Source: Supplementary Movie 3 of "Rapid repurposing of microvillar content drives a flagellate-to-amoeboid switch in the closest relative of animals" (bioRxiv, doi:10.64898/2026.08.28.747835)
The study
The authors work on the choanoflagellate Salpingoeca rosetta, a single-celled close relative of animals that normally carries an apical flagellum and a collar of microvilli. They squeeze living cells in a thin space and test how the cells sense and respond to this confinement.

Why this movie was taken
It belongs to a set testing whether calcium signalling is involved. The cells are a transgenic strain expressing RGECO, a genetically encoded fluorescent calcium reporter (brighter when calcium rises). Cells are confined during imaging, using a pressure-controlled confiner whose coverslip carries 2 µm micropillars; the moment of confinement is not stated or labelled. Three panels show the same field: left, RGECO in a colour scale over transmitted light (grey); middle, transmitted light alone; right, RGECO alone in the colour scale, where dark purple appears to be the low end (no scale key is shown). Transmitted light and epifluorescence. The printed clock runs from 0 to 23 s over 24 frames, about 1 s apart. Scale bar 5 µm.

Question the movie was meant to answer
Does the RGECO signal in the cells change around confinement, and if so, when, where and for how long?

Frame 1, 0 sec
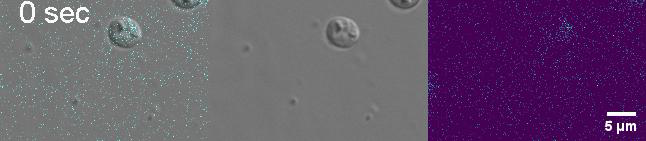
Salpingoeca rosetta is a single cell that normally beats one apical flagellum to draw water through a collar of microvilli, where it traps bacteria and engulfs them into food vacuoles. In eukaryotes generally, pumps hold resting cytosolic calcium near 100 nM, far below the level outside. Opening channels in the plasma membrane or internal stores can therefore raise it within a second or so, and calcium-binding proteins can pass that on to actomyosin or the flagellum. RGECO, a calmodulin-based sensor, brightens when calcium binds. The experiment asks whether squeezing a cell toward the 2 µm pillar height, well below its own thickness, triggers such a rise, perhaps through mechanosensitive channels or membrane damage.

For now calcium appears low: the one fully visible cell gives only a faint RGECO haze, barely above the speckled camera noise, with no convincing hot spot inside it. That cell is round, about 5–6 µm across, with a smooth outline, no blebs, and hollows that are probably food vacuoles. A second cell lies partly outside the field. Neither collar nor flagellum can be made out, but they may point along the optical axis or lie out of focus. The compact shape suggests the cell is not yet strongly flattened, though one frame cannot establish this.

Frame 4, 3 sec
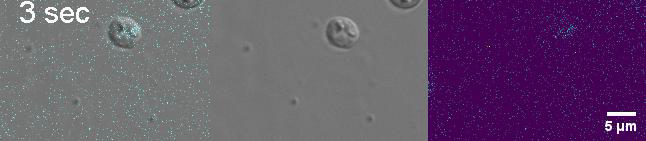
Calcium in the fully visible cell stays at its resting level through these three seconds. RGECO keeps giving the same faint haze in each frame, so it is probably real baseline reporter signal rather than camera noise. Its small shifts in strength and position are no larger than the frame-to-frame flicker. The haze is somewhat denser toward one side of the cell, which may only mean that food vacuoles exclude the reporter from the rest.

The cell body also holds its shape: the diameter, smooth outline and vacuole pattern are unchanged, with no spreading or blebbing. Either squeezing has not begun or it is too slight to widen the cell. The cell neither drifts nor turns, so it is probably attached or lightly held. One small particle, perhaps a bacterium, jiggles by about a micrometre while its neighbours stay fixed, so at least some fluid there is still free to move. These seconds can serve as a quiet baseline for any later calcium rise.

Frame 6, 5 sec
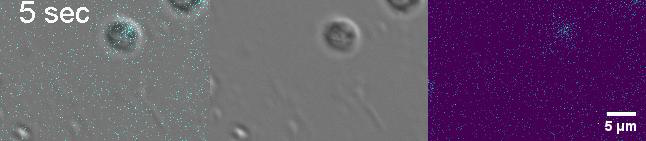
The confiner is probably closing on the cells now, but calcium has not yet clearly responded. At 4 s the cell is still sharp and unchanged, while one nearby particle has gone and a faint shadow enters the field. By 5 s the other small particles have disappeared, a new bright one and thin streaks have appeared, and both cells have darkened with bright halos. Such a field-wide change fits the descending coverslip pushing fluid aside and shifting the focal plane, so the darkening and lost vacuole detail are better read as defocus than as a change in the cytoplasm.

The fully visible cell remains round, without blebs, and its slight apparent widening is within what the halo could add, so real flattening is not established. RGECO looks marginally more clustered on the same side as before, but no brighter than the earlier flicker allows. If channels are being stretched, any calcium entry is still too small to detect. The streaks could be particles, surface marks or flagella; their identity is unclear.

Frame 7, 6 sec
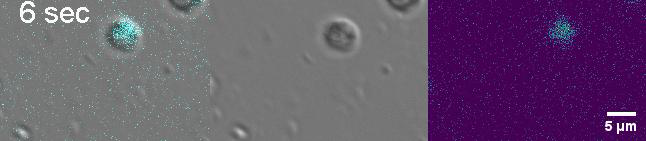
Calcium is now rising in the fully visible cell: within one second RGECO goes from a faint cluster to a bright signal across most of the cell body, well beyond the earlier flicker. The cell's outline is only modestly different and the background is no brighter, so refocusing alone is unlikely to explain it. Calcium probably enters through stretched or damaged plasma membrane, leaves internal stores, or both. At one frame per second, the spread is too fast to show where it began. The signal is densest on the side that was brighter before, but vacuoles excluding reporter or slight misalignment of the channels could cause that.

The streaks have gone and new specks appear, so the surrounding fluid or focus is still shifting, consistent with ongoing confinement. The cell remains round, without blebs or obvious widening, so calcium rises before any clear shape change. The partly visible second cell shows no convincing rise.

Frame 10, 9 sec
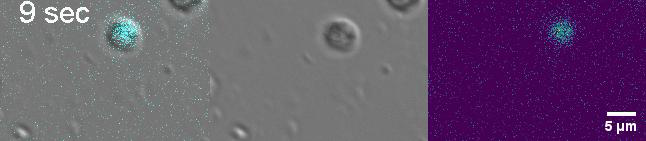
Calcium keeps building in the fully visible cell for two seconds after the jump, then seems to turn. RGECO climbs more slowly from 6 s to a maximum at 8 s, about six times the resting haze on this display, and is somewhat weaker at 9 s. Because R-GECO1 releases calcium with a half-time of roughly 0.1 s when calcium is removed (PMC3586699), three seconds of signal means that cytosolic calcium itself is high: entry or store release continues, or pumps have not yet cleared the load. The reporter fills much of the cell body without a travelling front, still biased to the same side.

The cell's shape can no longer be followed, because the transmitted-light picture from 7 s on is the 6 s picture repeated. Blebbing, contraction or renewed movement of the fluid could be going on unseen. RGECO, which is still updated, neither shifts nor spreads appreciably and stays inside the cell. That argues against gross rupture and against the roughly one-third widening expected if the cell were pressed to 2 µm, but not against a small leak or small blebs. The cut-off second cell still shows no convincing rise.

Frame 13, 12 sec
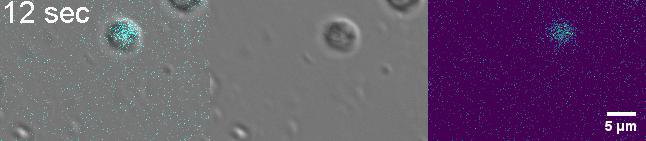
Calcium in the fully visible cell is past its peak and falling, though it has not returned to rest. RGECO drops at 10 s, recovers slightly at 11 s and drops again at 12 s, by which time roughly half of the rise seen at 8 s has gone. The signal still stands clearly above the quiet baseline, six seconds after the jump. A fast rise followed by this uneven decline fits pumps gradually outpacing a waning entry or store release; some bleaching of the reporter could contribute. The 10–11 s wobble is too small to call an oscillation.

Whether the cell has begun to contract, flatten or bleb cannot be told, because the transmitted-light picture is still the one from 6 s. RGECO keeps the same place and extent as it dims, so the cell has probably not moved far or spread widely, but cortical actomyosin could be acting on a scale the reporter does not show. The cut-off second cell again shows no convincing rise.

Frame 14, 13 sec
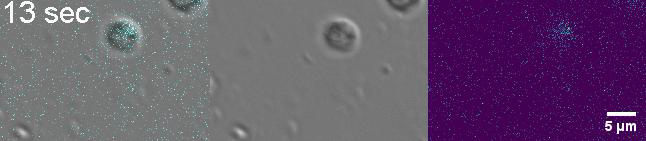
Calcium in the fully visible cell now falls most of the way to rest. Within one second RGECO drops from a signal across much of the cell body to a sparse cluster on the side that was always denser, leaving roughly an eighth of the peak rise. The decline had already begun after 8 s, so this is its steepest part. The display hides the dimmest signal, which may make the step look sharper than the calcium fall really was. RGECO becomes weaker without spreading into a wider haze, so defocus is unlikely, and the cut-off second cell does not dim in step, which makes a drop in illumination unlikely too.

The main elevation has thus lasted about seven seconds. Entry or store release has probably weakened or stopped, letting pumps and exchangers clear the calcium. The sensor should follow closely, since R-GECO1 unbinds with a half-time of roughly 0.1 s (PMC3586699). Bleaching alone would not produce such a step. Near-recovery would also argue against a large lasting membrane leak.

Shape, focus and blebbing cannot be judged here, because the transmitted-light picture is still the one from 6 s. The cut-off second cell has at most a few extra specks, too few to call a rise.

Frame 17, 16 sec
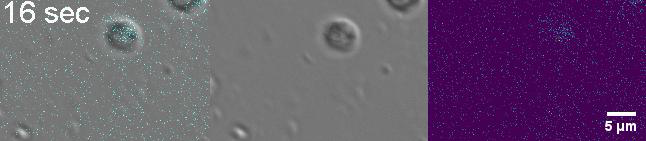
Calcium in the fully visible cell completes its return, so the fall at 13 s was real and not a one-frame dip in illumination. RGECO is now a sparse haze, slightly above the pre-rise level at 14 and 15 s and indistinguishable from it at 16 s. A small tail of raised calcium therefore probably followed the main fall by two or three seconds, with no second rise.

Pumps have restored resting calcium about ten seconds after the jump. Channels may have closed or inactivated, stores may have stopped releasing, or a small leak may have resealed. If the squeeze is still on, the cell answered its onset more than its continued presence. The movie cannot establish this, because the transmitted-light picture has been the same since 6 s and would not show the confiner lifting, the cell flattening or blebs forming. The haze keeps its bias to the same side at rest, which favours uneven reporter distribution around vacuoles over a local calcium source.

The cut-off second cell shows a few specks that come and go, not a convincing rise.

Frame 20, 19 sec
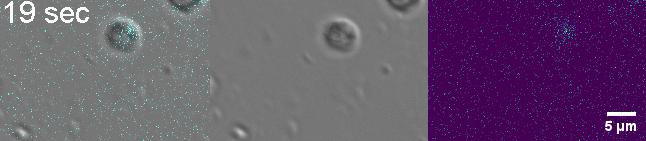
Calcium in the fully visible cell stays at rest for three more seconds, so it has now been near rest for about six seconds, nearly as long as the main elevation lasted. RGECO remains a sparse haze on the same side; its slight tightening at 17 s and 19 s is within flicker. With no second rise, this looks so far like a single transient instead of the start of repeated spikes, and pumps are probably holding resting calcium.

How far the cell is squeezed during this quiet period is unknown. At 6 s, the last time the transmitted-light picture was renewed, the cell was round and about 5.3 µm across; a sphere that size pressed to 2 µm at constant volume should spread to roughly 7 µm. The cell was therefore not fully flattened when calcium first rose, so first contact, partial squeezing or fluid shear may have been enough to start it. It may or may not have flattened since. The quiet therefore cannot show how cells behave under sustained full confinement. The cut-off second cell again shows only scattered specks.

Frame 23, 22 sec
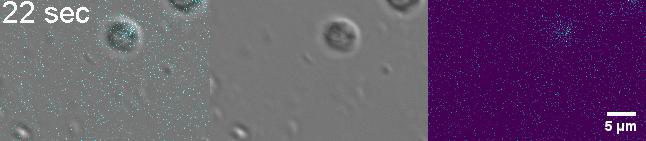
Calcium in the fully visible cell remains near rest. RGECO is a little more spread out at 20 s but tightens again at 21 s, so this is flicker and not a second rise. The cell has now been quiet for about nine seconds, longer than the roughly seven-second main elevation. That strengthens the reading of a single transient: whatever let calcium in or released it has probably closed, resealed or become refractory, and pumps are holding the baseline. A slower repeat beyond this recording cannot be excluded.

What the calcium pulse did to the cell is not visible here. The transmitted-light picture has not been renewed since 6 s, so its unchanged outline says nothing about blebbing, delayed contraction or loss of the flagellum and collar. In the authors' companion recording of ionomycin-treated cells of this species, many cells show blebs together with the RGECO rise, so a similar response may have gone unrecorded. The cut-off second cell still shows only scattered specks, so the evidence for a calcium response rests on one cell.

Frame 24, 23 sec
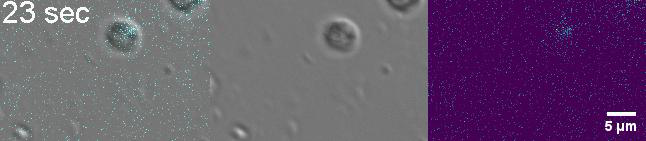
Calcium in the fully visible cell is still at rest: RGECO remains a sparse haze on the same side, no brighter than its recent flicker. The cell's shape is still unknown, because the transmitted-light picture remains the one from 6 s.

The recording therefore ends with one transient in this cell: a rise within a second at 6 s, just after the field-wide disturbance at 5 s, a peak at 8 s, a decline to about half by 12 s, a steep fall at 13 s, a faint tail to 15 s and about eight quiet seconds at baseline. That timing fits a response to the onset of squeezing, though the onset is inferred and one coincidence cannot exclude a spontaneous event. The movie cannot separate channel entry, a brief leak and store release; removing external calcium or blocking channels would help. Because focus shifted at 5 s, full return to the original baseline is only approximate. The cut-off second cell never showed a convincing rise.

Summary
Salpingoeca rosetta, like other eukaryotes, presumably keeps cytosolic calcium low with pumps, so opening channels or stores, or a small membrane leak, can raise it within about a second. RGECO brightens as it binds that calcium. From 0 to 5 s the one fully visible cell rested with a faint RGECO haze. Around 4–5 s particles moved and focus shifted across the field, probably as the confiner closed. At 6 s calcium jumped through much of the cell body. RGECO peaked at 8 s at about six times the resting haze on this display, had lost roughly half of that rise by 12 s, fell steeply at 13 s, left a faint tail to 15 s and was at rest from 16 to 23 s. Pumps probably cleared the calcium as entry or release waned. The cell was still round, about 5.3 µm across and unblebbed at 6 s. After that the transmitted-light picture is one repeated image, so later flattening, blebbing or contraction cannot be judged. RGECO neither moved nor spread appreciably while bright, which argues only against large displacement or widening up to 12 s. Neither flagellum nor collar could be assessed. The cut-off second cell showed no convincing rise.

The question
Yes for the signal, only partly for its cause. In the fully visible cell RGECO is faint at 0–5 s, bright at 6–12 s with a peak at 8 s, and near baseline from 13 s: one transient of about seven seconds with a faint tail of two or three more. Frames 0, 6, 8, 12 and 19 s show the sequence. The signal fills much of the cell body, denser on one side, with no resolvable origin or travelling front. It begins about a second after the disturbance at 5 s, which fits a response to confinement onset. However, confinement is unlabelled, flattening cannot be followed after 6 s, only one cell clearly responds, and no unconfined control is shown. Cause and source of calcium therefore remain open.

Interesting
First, calcium is cleared in two phases, a sag from 8 to 12 s and then a steep fall at 13 s. R-GECO1 unbinds with a half-time of roughly 0.1 s (PMC3586699), so the sensor is not what keeps the signal up for seconds. Channels may inactivate, stores may run down or a leak may reseal. The decline is clear; the sharpness of its last step is less so, because the display hides dim signal, and the mechanism is a guess. Faster imaging of raw intensities, repeated squeezes, external calcium removal and a membrane-impermeant dye could separate these.

Second, calcium rises before the cell is visibly flattened or blebbing, so the trigger may be contact, fluid shear or slight tension instead of full flattening. I am moderately confident, since the 6 s picture is a fresh one but out of focus. What follows is hidden: in the authors' companion recording of a confined LifeAct cell, spreading and blebs are plain about three seconds after onset, the stage at which this movie's transmitted-light picture has stopped updating. Transmitted light that keeps updating, together with RGECO and myosin or flagellar imaging, would show whether the pulse precedes the shape change.

Third, the neighbouring cell shows no clear rise, suggesting that sensitivity, local contact or reporter level differs between cells. Confidence is low because it is mostly outside the field. Imaging many whole cells with a calcium-insensitive reference marker, then adding ionophore, would show whether non-responders can report calcium.

